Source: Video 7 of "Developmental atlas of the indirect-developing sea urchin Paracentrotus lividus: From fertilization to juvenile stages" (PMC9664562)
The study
The authors describe and stage the development of the sea urchin P. lividus from fertilization to juvenile, mostly by light microscopy of live specimens.

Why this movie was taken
It is part of the description of the late juvenile stage. It shows a juvenile 8 days after metamorphosis in oral view (the side bearing the adult mouth), centred on the region of Aristotle's lantern, the masticatory apparatus with its teeth. Juveniles were kept at about 16°C and fed rehydrated Tetraselmis algae from day 7. For imaging they were generally mounted alive in filtered seawater between slide and cover slip with clay spacers. Single panel, transmitted light, apparently bright-field; no genetic modification, treatment or fluorescent marker is stated, so colours appear to be natural. The paper reports red-pigmented cells in the juvenile epidermis and skeletal plates, spines and podia on the body. Frame interval, playback speed and scale are not stated; no clock or scale bar is visible in the frames supplied.

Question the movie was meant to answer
What do Aristotle's lantern and the teeth do, if anything, in a live juvenile at this age?

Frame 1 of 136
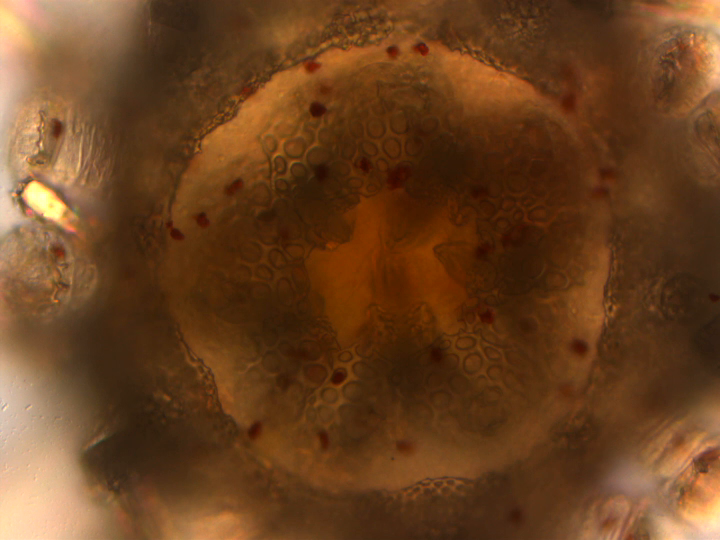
The juvenile is seen from its oral side, with the peristomial membrane, the flexible skin around the adult mouth, spanning the round opening in the rigid test. Around the centre lie plates of stereom, the porous calcite mesh laid down by skeletogenic mesenchyme cells, visible as rings of rounded pores; these are probably buccal plates. Beneath them should sit Aristotle's lantern, five jaws each carrying one continuously growing calcite tooth. In adult P. lividus, protractor muscles push the lantern outward and move the teeth together, retractors withdraw it and pull the teeth apart, and interpyramidal muscles between the jaws draw the teeth together (PMC3356314). All three sets are already present in early juveniles, along with muscle bands circling the mouth in the peristomial membrane (PMC7968366). The movie asks whether this apparatus works about a day after food was first offered.

At this moment the oral tissues are drawn apart around a lobed, roughly five-rayed central area. Three tapering bodies point to one place near its middle, about a fifth of a turn apart: a sharp wedge, a ridged set of central folds rising from behind the lower lip, and a blunter body at the far end. They are probably the tips of three of the five teeth; the other two are not resolved, and pharyngeal folds could look similar. Transmitted light superimposes layers, so the frame cannot show whether the mouth is perforated or the muscles are active. Red-pigmented cells, probably carrying echinochrome as in other urchins, dot the peristome and its rim. The surrounding rounded structures holding small skeletal pieces are probably podial discs.

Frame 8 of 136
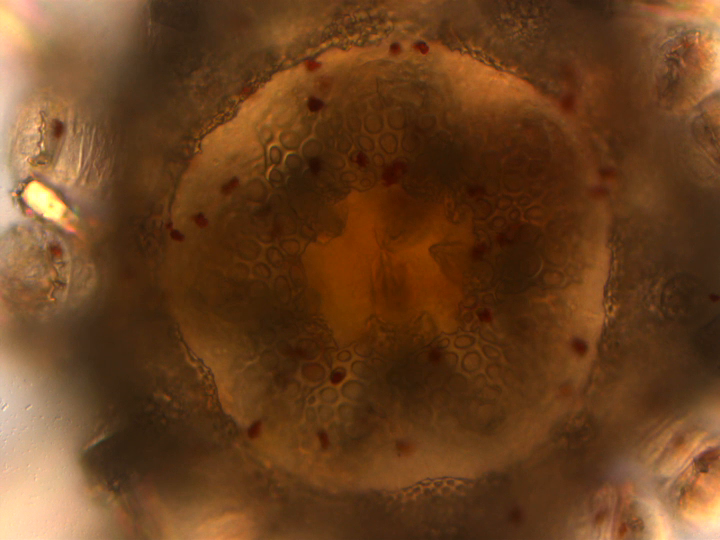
The soft peristome is shifting inside the rigid test, which suggests that muscle beneath it is already pulling on this tissue. Pigment cells and plates near the mouth creep together toward one side of the rim, while pigment cells at the test margin stay put, so this is not drift of the whole animal. The shift builds gradually and is largest in the plates on the side it moves toward. Their stereom pores also change contrast and apparent shape, which probably means the plates are tilting or changing depth as the skin flexes.

Across its width the gap neither opens nor closes, because its opposite margins move in the same direction. Along the other axis it lengthens by roughly a tenth: the lower lip draws back off the ridged folds while the far end creeps outward. The folds become more distinct and taper to an apex that touches or overlaps the far-end tip, and the wedge comes slightly nearer to both. If these are tooth tips, they are shifting a little under a slowly lengthening mouth. The lantern leaning sideways under uneven protractor or retractor pull would fit, but peristomial muscle or fluid pressure could do the same. No bite is visible yet.

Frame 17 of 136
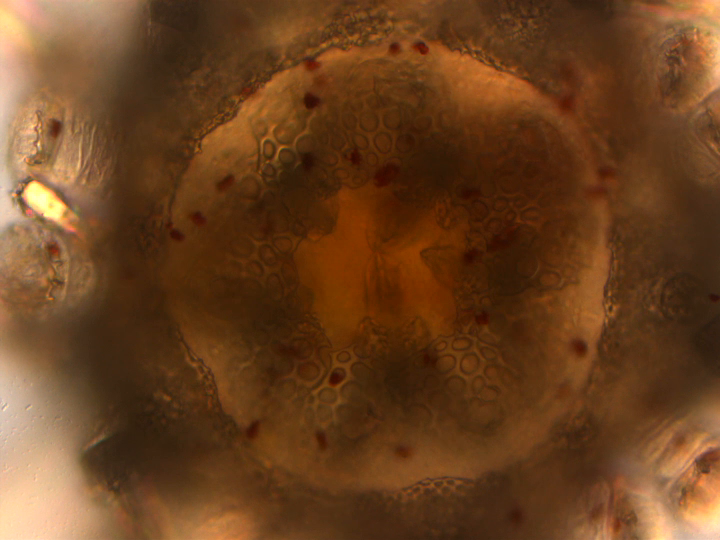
The muscles under the peristome are probably still pulling it slowly, and the oral tissues are displaced a little further in the same direction as before. The wedge, a probable tooth tip, and the pigment cells beside it travel about as far as the lip across the gap, so the gap keeps nearly the same width. Pigment cells at the test rim stay put, and the buccal plate carrying a pigment cell on the adjoining side of the mouth barely moves. The pull is therefore uneven, and the largest shift is no longer confined to the side being approached.

The lower lip keeps drawing back, so the mouth lengthens a little more and uncovers more of the ridged folds. These move less than the lips, which suggests that skin and deeper tissue are not rigidly coupled, though tilting could look similar. The apex of the folds remains against the far-end tip, and the wedge edges closer to them. Some outer pigment cells edge outward, consistent with slight stretching of the skin. A lantern tilt remains plausible, but the three tips do not close together, so this is still not a bite.

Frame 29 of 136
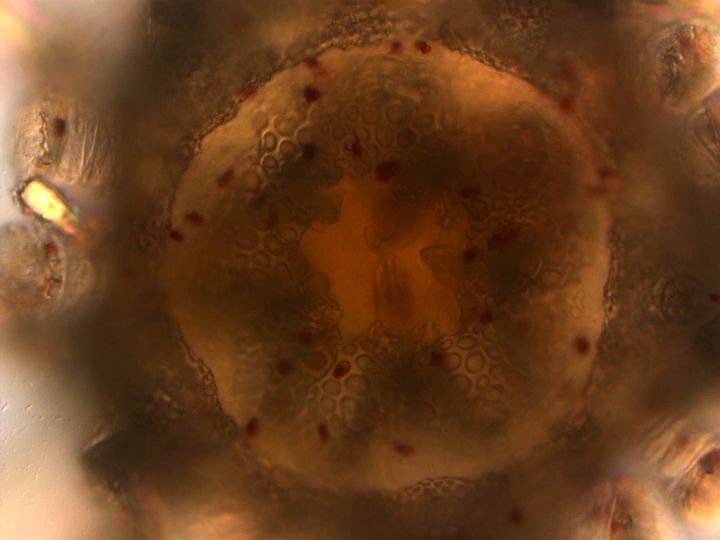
The oral apparatus turns from slow opening to closing. At first the lower lip continues to draw back and the mouth reaches its greatest length so far. During this near pause in the sideways pull, the apex of the ridged folds separates from the far-end tip by a narrow bright gap and then comes back against it. Two probable tooth tips thus part and return while the lips are widely drawn back, though two pharyngeal folds could look the same.

In the last few frames the motion reverses more abruptly. The lower lip starts forward again, the lip opposite the wedge advances over the opening, and the adjoining buccal plate with its pigment cell moves toward the mouth. The far end slides outward with its pigment cells, while the test margin barely moves. The lips therefore no longer travel together.

The central folds shift toward the wedge, which itself stays almost still. That weakens the idea of the lantern tilting as one rigid unit and favours local contraction of lip or pharyngeal muscle, though jaws moving separately remain possible. Two pigment cells sharpen beside the advancing lip, so that tissue has probably tilted or changed depth.

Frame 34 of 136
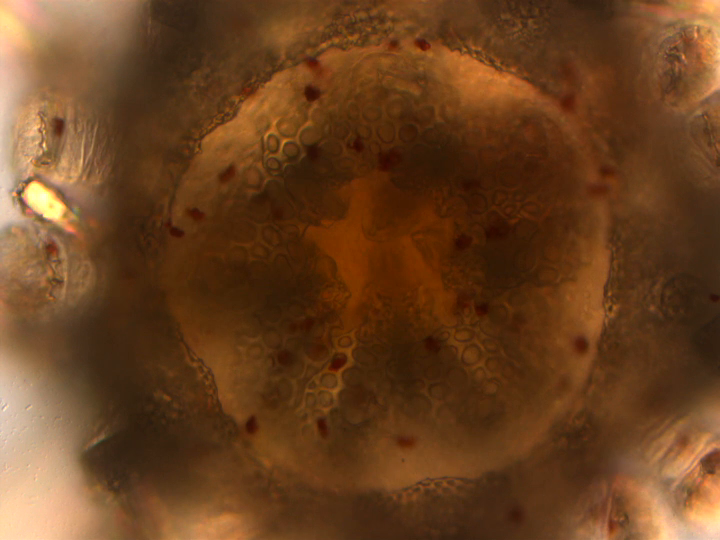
The lips around the mouth are now being drawn inward together from several sides, so the local pulse has become a broader constriction, though still a lopsided one. The lower lip moves furthest and quickest, sweeping up over the ridged folds several times faster than it had earlier withdrawn; that speed fits active contraction. The side lips advance as well, and the gap narrows into a slimmer, more clearly five-rayed star. The far end keeps sliding outward toward the rim, so the mouth is shifting as well as narrowing. The test margin hardly moves.

The wedge, nearly still before, now travels inward and toward that far end with its neighbouring pigment cells, coming closer to the far-end tip. The far-end tip stays sharp, but the folds lose their pointed apex and blur, so this deeper part has probably sunk or slid beneath it while the lower lip covers its base. Probable tooth tips are therefore shifting as the lips close, which restores jaw movement as a possibility, but a ring of peristomial or lip muscle could carry them too. The two buccal plates opposite the far end show narrower, tilted-looking bands of stereom beside a broadening dark area, perhaps because tissue or a jaw is bulging between them. The opening remains.

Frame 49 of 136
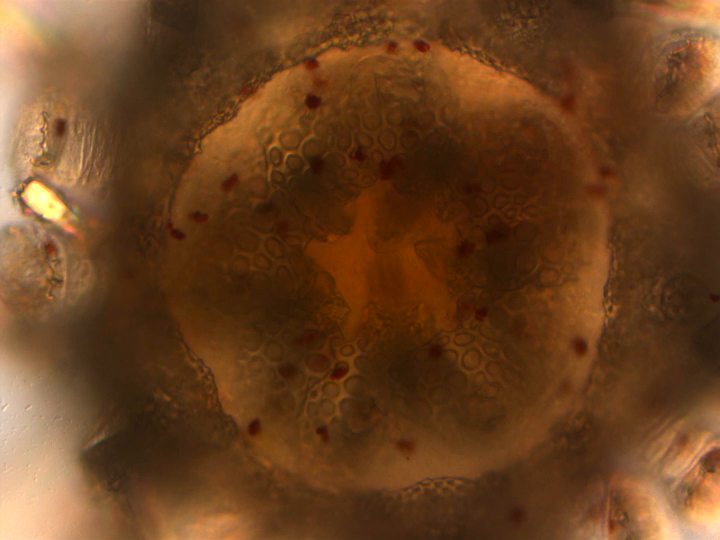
The oral tissues now appear to be relaxing: the constriction peaks early, then gives way to a return movement. The side lip opposite the wedge first pushes a little further over the opening, then withdraws slightly. Pigment cells and plates on all sides of the mouth then move together, away from the far end and toward the two opposite buccal plates, reversing the earlier slide. The lower lip also reaches its furthest advance early and afterwards slips back off the folds. Most of the plate movement happens in a short step, followed by slow creep, while the test rim barely moves. Fast release with a slow tail would suit elastic recoil of the peristomial membrane after muscle lets go, though opposing muscles could also pull it back.

The stereom pores of those two plates look wider and rounder again, so they have probably tilted back. The rounded far-end tip stays superimposed on the blurred upper end of the folds, and the outline of the wedge becomes clearer as it returns with the skin. Lantern muscles could contribute, but overlap in projection does not show that teeth touch or bite.

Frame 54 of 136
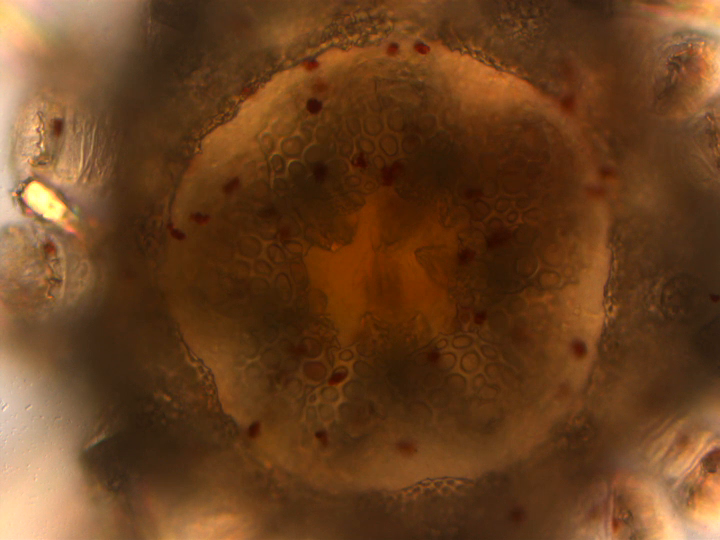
The mouth is reopening unevenly while the oral tissues continue their return. The lip opposite the wedge holds its inward bulge at first, then pulls back from the opening over a few frames and flattens, so the gap broadens there. The wedge itself does not withdraw outward; it rides with the surrounding skin toward the two buccal plates opposite the far end. Pigment cells near the mouth make the same shift, those near the rim move less, and the test is nearly still, as expected for a flexible membrane anchored at its edge. The lower lip also keeps slipping back.

The return speeds up toward the end instead of dying away. A single passive recoil should slow with time, so either a second muscle has let go or an opposing one is now pulling. The stereom behind the retreating lip shows larger, clearer pores, while the neighbouring plate toward the far end loses its sharp pore edges; the skin there has probably tilted or changed depth as it unfolded. The far-end tip narrows to a point against the upper end of the folds. Only one side clearly opens, so coordinated parting of five teeth is not shown.

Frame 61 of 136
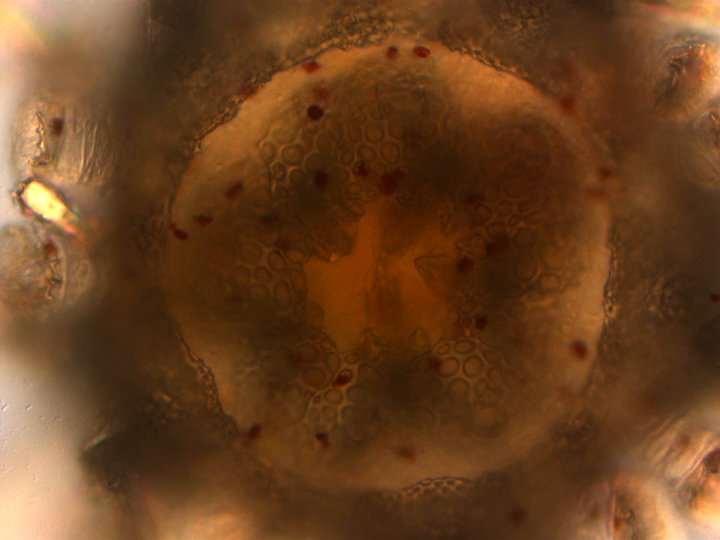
The oral tissues are settling toward an open resting position. Pigment cells beside the mouth cover most of the distance early and have nearly stopped by the end, while the test margin stays still. This slowing fits elastic recoil of the peristomial membrane, damped by surrounding tissue and fluid, after muscle release; a fading active pull could look the same.

The lip opposite the wedge has stopped retreating, so the mouth does not widen across. The lower lip, however, withdraws further than anything else, more than twice as far as the far end travels, so the mouth lengthens and the ridged folds are uncovered again.

The wedge moves with the lips by a similar amount, which suggests closer coupling of skin and deeper tissue than during the first pull. The ridges of the folds and the lines within the wedge sharpen, probably because these structures have changed depth or tilted, and the upper end of the folds now overlaps the far-end tip. A passive lantern shift remains possible; the wedge neither approaches nor leaves the other two tips.

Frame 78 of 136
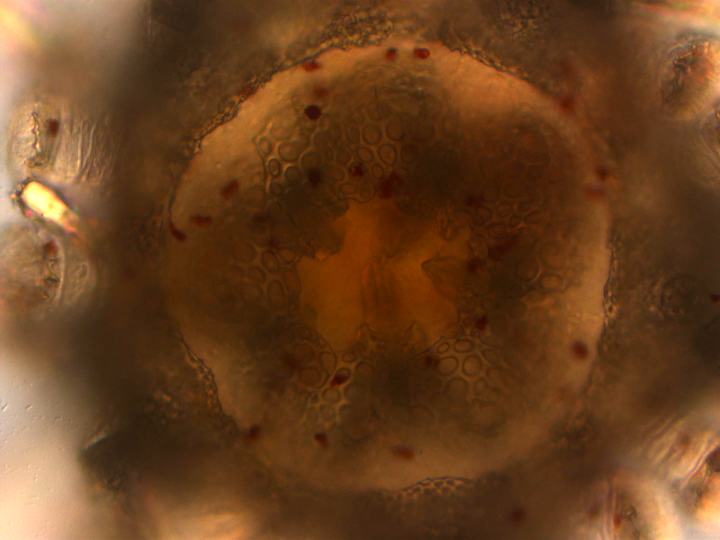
The mouth is now widening from both sides, probably because muscle has become active again rather than because elastic recoil is continuing. The skin had almost stopped moving, yet the wedge and its nearby pigment cell step outward over a few frames and then largely hold. The lip opposite, by contrast, creeps outward and then makes a clearer retreat late in the interval.

The test rim moves little, so this is true separation of the two sides, not sideways transport of the whole mouth. Along the other axis the mouth shortens modestly: the lower lip edges forward over the base of the folds, pauses and slips partly back, while the far end moves slightly inward. The far arm of the star becomes broader and less pointed. Stereom pores in the plate above and beside the retreating lip gain contrast, probably as it tilts.

The wedge draws clearly away from the apex of the folds, which stays over the far-end tip. One probable tooth leaving the others would suit a jaw swinging outward, but peristomial muscle pulling the lips apart remains possible. Because the two sides move at different times and the other tips do not follow, coordinated opening of five teeth is still not shown.

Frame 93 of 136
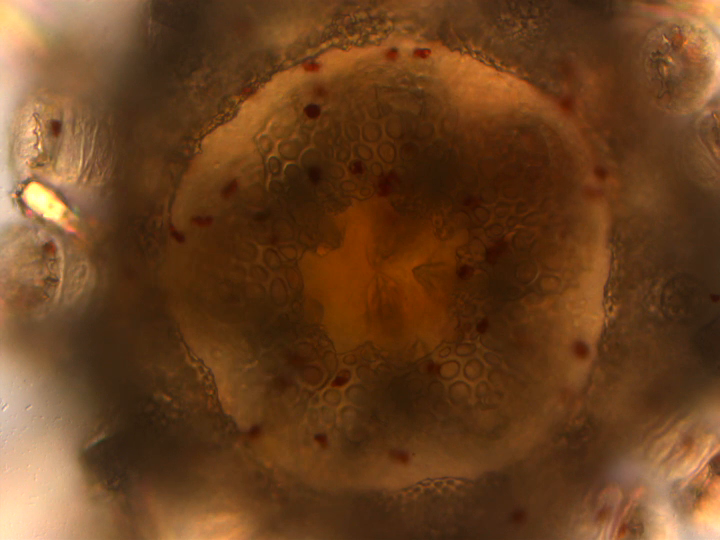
The deeper oral apparatus is now active: while the lower lip draws back fully, the bodies inside the mouth shift against one another. The wedge and its neighbouring pigment cell step well inward after a short still period, reversing their earlier outward jump, then ease back slightly. As the wedge comes in, the ridged folds fan out from a small, clean apex, and this apex separates from the rounded far-end tip by a narrow bright gap. A few frames later the two come together again, apex to apex, with the wedge pointing at the same spot. This is what tooth tips parting and meeting would look like; pharyngeal folds puckering would also fit. Contact is seen only in projection, so it is not a proven bite.

Over about the same time the lower lip and its small projections withdraw from the opening, yet the plates and pigment cells behind them hardly move; that lip is therefore probably folding or tilting locally. The mouth is now longer than at any earlier moment. The side lip opposite the wedge and the test rim stay nearly still.

The wedge's reversible movement fits a jaw swinging under opposing muscles, but peristomial muscle could also do it. A podium beyond the rim also turns its disc, independently of the mouth.

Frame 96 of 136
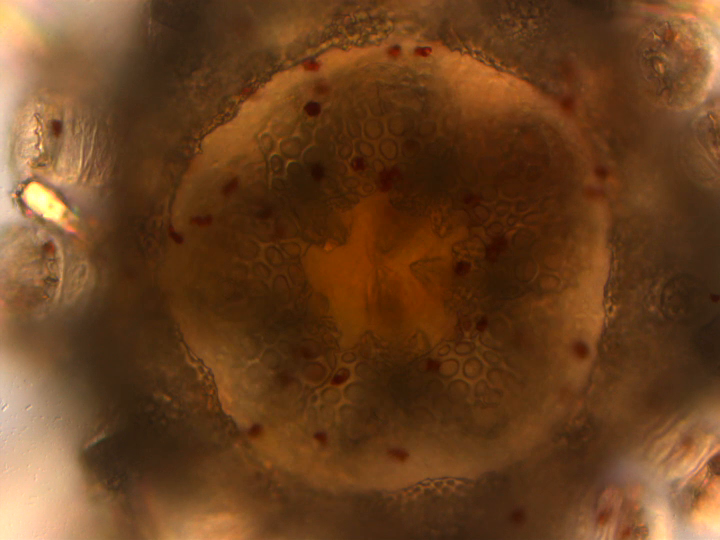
The lower lip of the mouth is closing back over the opening, reversing the withdrawal just seen, probably because muscle in or beneath it is contracting again or because a folded edge is springing back. The lip advances progressively, its small projections stand up as points inside the gap, and the adjoining corner toward the lip opposite the wedge moves in too, so the lower part of the star narrows. The buccal plates and pigment cells behind shift only slightly, which supports local unfolding or tilting of the lip rather than transport of whole plates.

The wedge and its neighbouring pigment cell also edge a little inward and away from the lower lip. The apex of the central folds stays gathered against the far-end tip and shifts only slightly the same way. Surface lip and deeper bodies are therefore still moving partly independently. Pores in one upper plate lose contrast, probably from a small tilt. One jaw could be assisting, but the wedge remains well short of the other two tips.

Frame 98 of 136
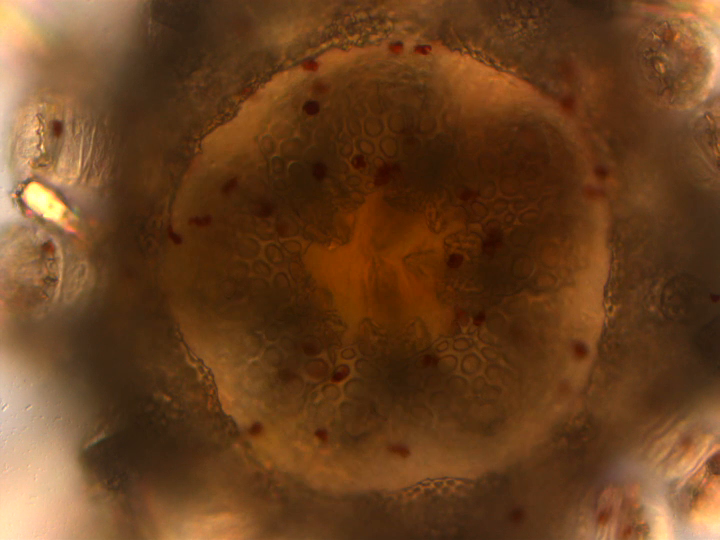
Muscle in the oral apparatus is now probably contracting more broadly: the lower lip keeps advancing, and the wedge side of the mouth and the deeper folds now join it. The wedge and its pigment cell travel together across the opening and away from the lower lip, continuously through the interval. The gathered apex of the folds moves in nearly the same direction, ending the partial independence of the previous interval. The opposite side lip and upper tissues shift less and the test margin barely moves, so the star narrows rather than simply being carried along.

The shared movement strengthens the case for the lantern, or one of its jaws, carrying teeth and lining with it, though a pharyngeal contraction tugging on the wedge could look the same. Stereom pores sharpen behind the lower lip and soften in an upper plate, so the peristome is probably also tilting. The far-end tip loses its clear rounded outline, and the wedge narrows its distance to the apex of the folds without reaching it, so this is not a demonstrated bite.

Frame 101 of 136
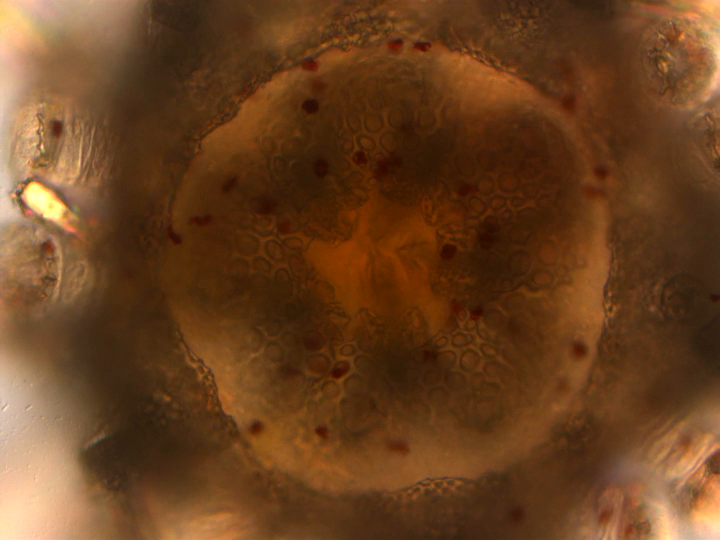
The oral apparatus is still under active pull and is still constricting, while the mouth as a whole is carried toward the far end. The lower lip advances about twice as far as the far end, with its pigment cluster, gives way outward, so the gap shortens as it travels. The wedge with its pigment cell and the gathered folds keep moving the same way, and the wedge closes the gap a little further against the opposite lip, which hardly moves. The wedge's pigment cell slows with each step, as expected if muscle tension is approaching balance with the stretched membrane, whose attachment at the test rim stays still.

This resembles the first constriction, when the lower lip also swept forward quickly and the wedge moved inward and toward the far end, so the lopsided movement seems to recur. The wedge now points at the apex of the folds from about half the distance seen when the mouth was widest across. Folds and wedge moving together favours a lantern tilt, and their approach would suit teeth drawing together, though uneven peristomial or pharyngeal muscle remains possible. The wedge does not reach the folds.

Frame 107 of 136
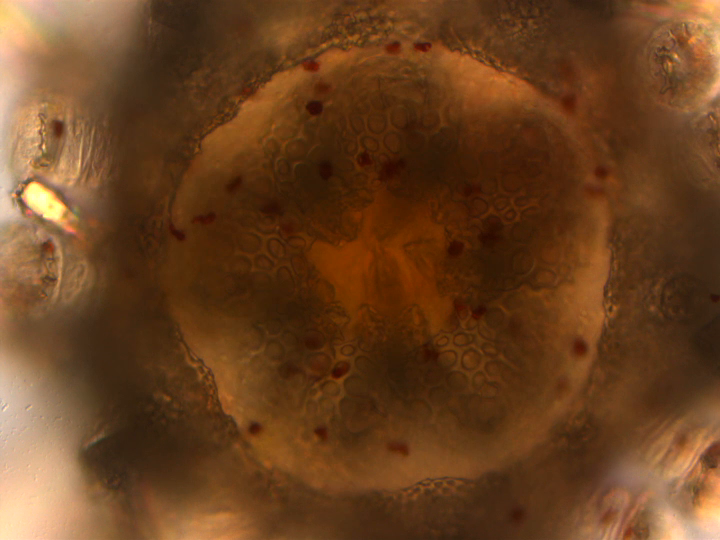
The pull toward the far end has largely ended, and the wedge side of the mouth now swings outward while the upper peristome and the lip opposite follow it sideways. The wedge's pigment cell pauses, takes one clear step outward and then creeps on more slowly. The opposite lip advances about as far in the same direction, and pigment cells around the far end and behind the upper part of that lip drift with it. The far-end cells sag slightly back toward the mouth. The two lower buccal plates and the test rim hardly move, so the membrane is shearing.

Because both sides move together, the mouth does not widen. The lower lip stays forward, and the mouth holds its constricted shape, even shortening slightly. This is the second outward step of the wedge, strengthening the case for a repeatedly moved part, perhaps one jaw under opposing muscles; but here the opposite side moves with it, so peristomial muscle pulling from that side, or elastic release after the last contraction, could also produce it. The folds shift the same way and look more distinct, probably from a depth change. The tips do not spread apart, so opening of the teeth is not shown.

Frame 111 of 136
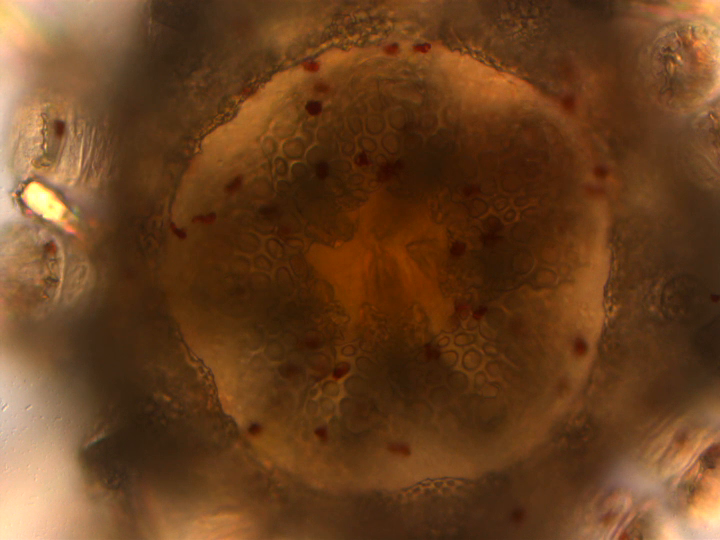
The mouth begins to widen slightly between the wedge and the upper part of the opposite lip, probably because muscle tension on that side has changed. The upper peristome reverses its sideways drift: pigment cells behind the opposite lip creep outward, and that lip's upper edge retreats with them. The wedge and its pigment cell still edge outward the other way, so the two sides truly separate. Further down, the same lip keeps its inward bulge and the lower lip stays forward, so most of the gap remains constricted. The far-end cells move little, and the gathered folds and test rim barely change.

Pores in the upper plate behind the retreating lip gain contrast, probably as it tilts or changes depth. The earlier widening ran in the same order: wedge outward first, opposite lip later, pores sharpening behind it. That repeat suggests recurring staggered opening, perhaps by separate jaws or by peristomial muscles working in turn. The slow creep could equally be elastic return, and five teeth parting together is still not shown.

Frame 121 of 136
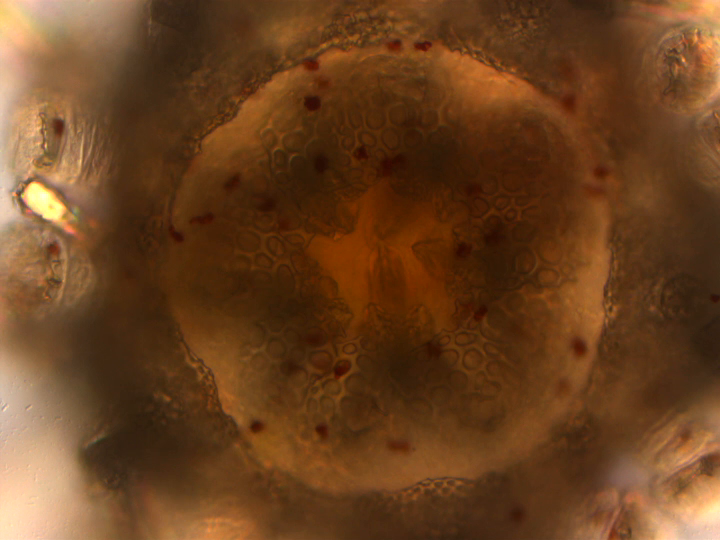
The mouth is now opening lengthwise as well as slightly across, probably because a new muscle pull draws the upper peristome toward the far end. The change is staged. For most of the interval the wedge and its pigment cell creep outward and away from the apex of the ridged folds, while the lips around them stay forward and nearly still. The ridges become clearer but still converge on the far-end tip, so one probable tooth tip is leaving the other two rather than all of them spreading.

Then, in a rapid movement at the end, the far-end pigment cluster and the cells behind the opposite lip move outward together. The lower lip hardly follows and the test rim stays still, so the far arm of the star lengthens and sharpens. That sudden movement after near stillness fits active contraction better than slow elastic return. Pores fade in one upper plate and clear in the plate beside the opposite lip, so the skin is probably tilting. A jaw swinging out followed by a separate pull on the skin would fit, but peristomial muscle could do both, and the lower lip does not withdraw. A full five-tooth opening remains unproven.

